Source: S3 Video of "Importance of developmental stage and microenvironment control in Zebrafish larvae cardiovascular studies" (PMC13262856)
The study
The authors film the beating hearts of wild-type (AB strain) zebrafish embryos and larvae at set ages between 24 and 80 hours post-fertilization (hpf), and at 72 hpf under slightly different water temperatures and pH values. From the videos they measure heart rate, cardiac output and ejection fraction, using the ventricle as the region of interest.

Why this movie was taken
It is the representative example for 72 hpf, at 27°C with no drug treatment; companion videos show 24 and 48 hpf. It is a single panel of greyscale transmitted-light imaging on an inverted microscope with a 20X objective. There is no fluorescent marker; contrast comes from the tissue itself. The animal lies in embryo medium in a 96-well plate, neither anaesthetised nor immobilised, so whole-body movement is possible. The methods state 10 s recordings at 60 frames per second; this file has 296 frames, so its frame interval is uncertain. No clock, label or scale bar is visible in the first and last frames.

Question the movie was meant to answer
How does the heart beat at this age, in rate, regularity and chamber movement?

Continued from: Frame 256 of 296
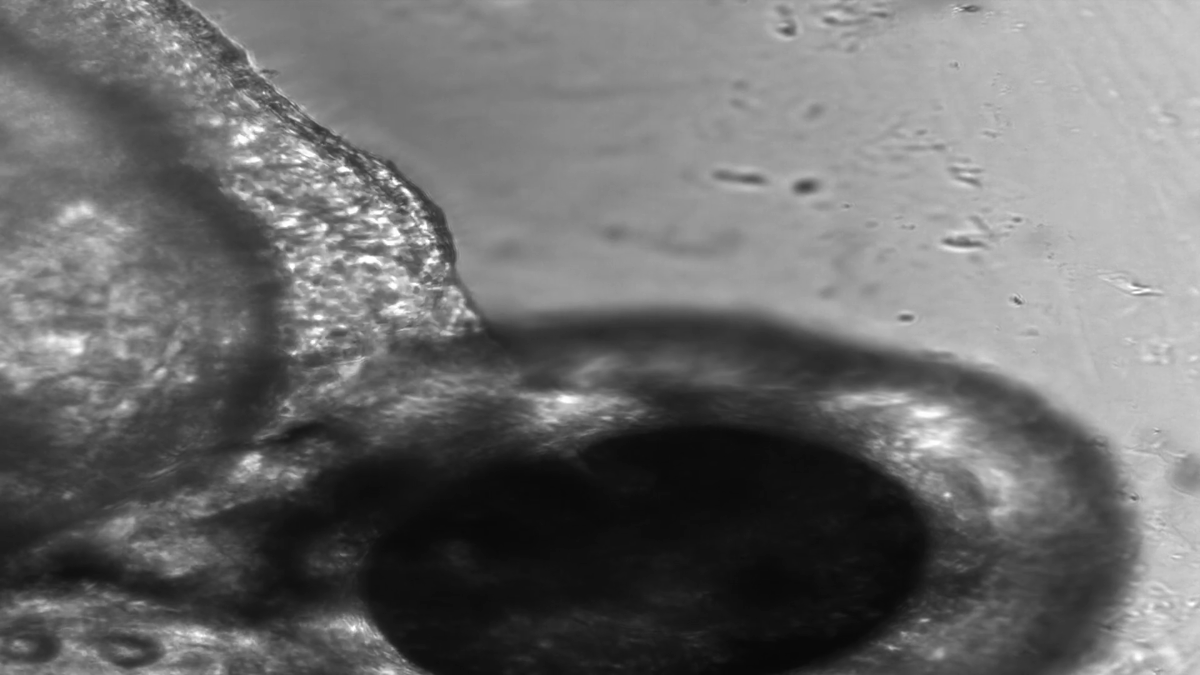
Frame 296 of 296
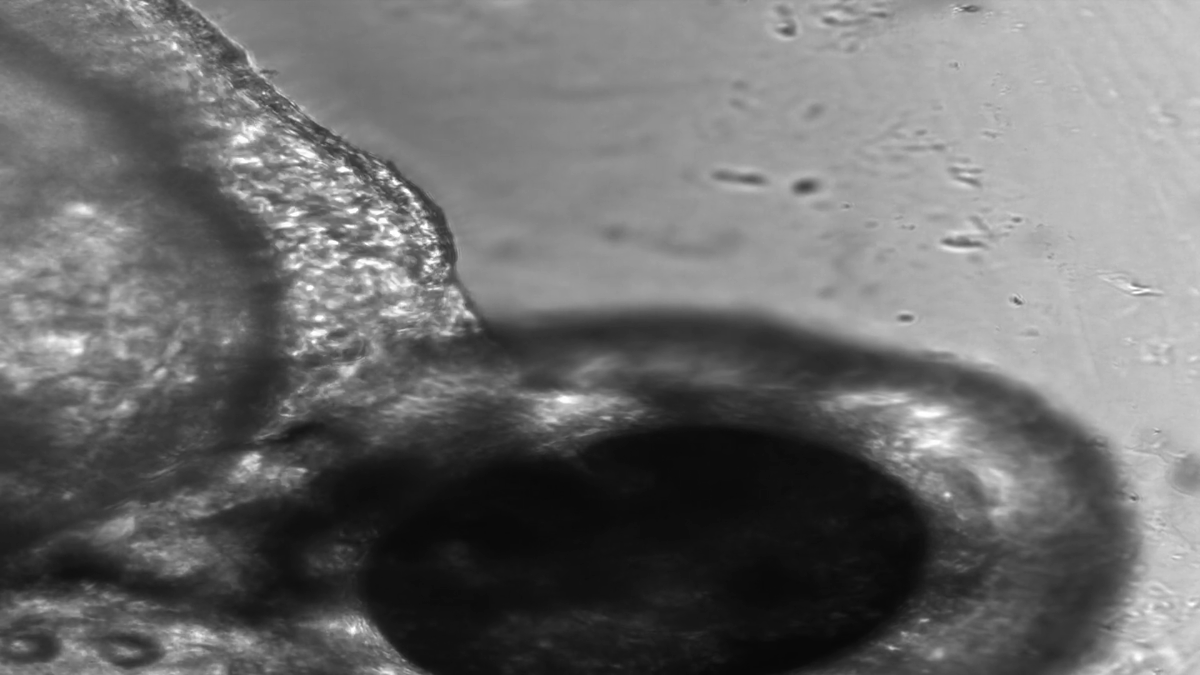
The heart ends the movie still beating steadily. Forty frames bring the tissue back to nearly the same phase, perhaps slightly earlier, as expected if four beats take about 41 frames. That again gives roughly 175 beats per minute if the movie runs at 30 frames per second. No beat is skipped in this interval, so the pacemaker neither drifts nor pauses.

The last cycle repeats the proposed chamber order. Small rounded profiles, probably slow blood cells, appear in the corner between yolk and head, then give way to streaks. A few frames later, a larger mass near the ventral skin rounds toward the head, with curved bands at its edge. These break up within about three frames as the head-side region pales. This fits an emptying atrium followed by ventricular contraction, although overlapping walls prevent certain assignment.

Yolk and eye are unchanged, and the skin over the heart returns to the same place after each beat, with no visible swelling. The movie supports a fast, regular, probably alternating two-chamber beat, but ejection fraction cannot be judged by eye without a clear ventricular border.

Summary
Each beat of this 72 hpf heart appears to move blood in two steps: one chamber, probably the atrium, empties into a second, probably the ventricle, which contracts while the first refills. In other work, contraction starts at the venous inflow (PMC3473062), and a delay at the atrioventricular canal separates the two chambers (PMC8558220). In this movie, a pocket of profiles in the corner between yolk and head fades as a larger mass beneath the ventral skin swells toward the head for about five frames. The mass then pulls back within about two frames, with curved bands, and its head-side region pales while the pocket returns.

The whole movie holds about 28 complete cycles, averaging 10.3 frames each. Assuming the 296 frames span 10 s, a beat takes about 0.35 s, with the early phases near frames 3, 6, 8 and 11 about 0.1 s apart. No beat is dropped. The yolk and eye stay put, and no pericardial swelling develops over the roughly 10 s.

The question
The movie answers the question partly. The heart beats about 175 times per minute if the movie runs near 30 frames per second. The rate depends on that assumption: the 48 hpf companion has 500 frames, and its stated 147 beats per minute implies about 50 frames per second. That speed would give about 290 here, and 60 would give 350, both well above the roughly 210 reported at 28°C (PMC7005164). The beat is regular: intervals vary by about 0.3 frame, or 3% of a beat, partly measurement error, and none lies outside about 9.5–11 frames. A one-frame lag around frames 170–187 corrects itself and could be uneven frame timing. Chamber movement is less clear. Frames 6 and 8 show the contrasting full and paler phases, and frames 215 and 296 resemble frame 8, about 20 and 28 beats later. The larger mass is probably the ventricle, but its border cannot be traced all round, so ejection fraction remains unmeasured.

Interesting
The ventral body wall moves with the heart, by about 3% of the distance from yolk to skin. Near the head it moves outward after the contraction, as the pocket in the corner refills, and sinks again as the larger mass swells toward the head. The beating heart may tug or push the thin pericardial wall. I am sure of the movement, less of its cause. Tracking skin and myocardium together, before and after reversibly stopping the heart, would test it.

The head-side region pales once per beat, just as the larger mass pulls away from the head. Ventricular emptying is the likeliest cause, but pericardial fluid shifting or the wall leaving focus would look similar; my confidence is moderate. Much of the grain also returns to the same place at the same phase of every beat, as heart wall and skin would but flowing blood cells would not, so grain is a poor measure of blood. Fast light-sheet imaging of labelled myocardium and red blood cells would separate these.

Motion peaks twice per beat: strongly as the larger mass contracts, and more weakly earlier, as the pocket empties. Atrial and ventricular emptying could explain this, but venous inflow over the yolk could contribute. I am moderately confident of two bursts. Particle tracking of labelled blood cells, alongside calcium imaging of both chambers, would time each source.

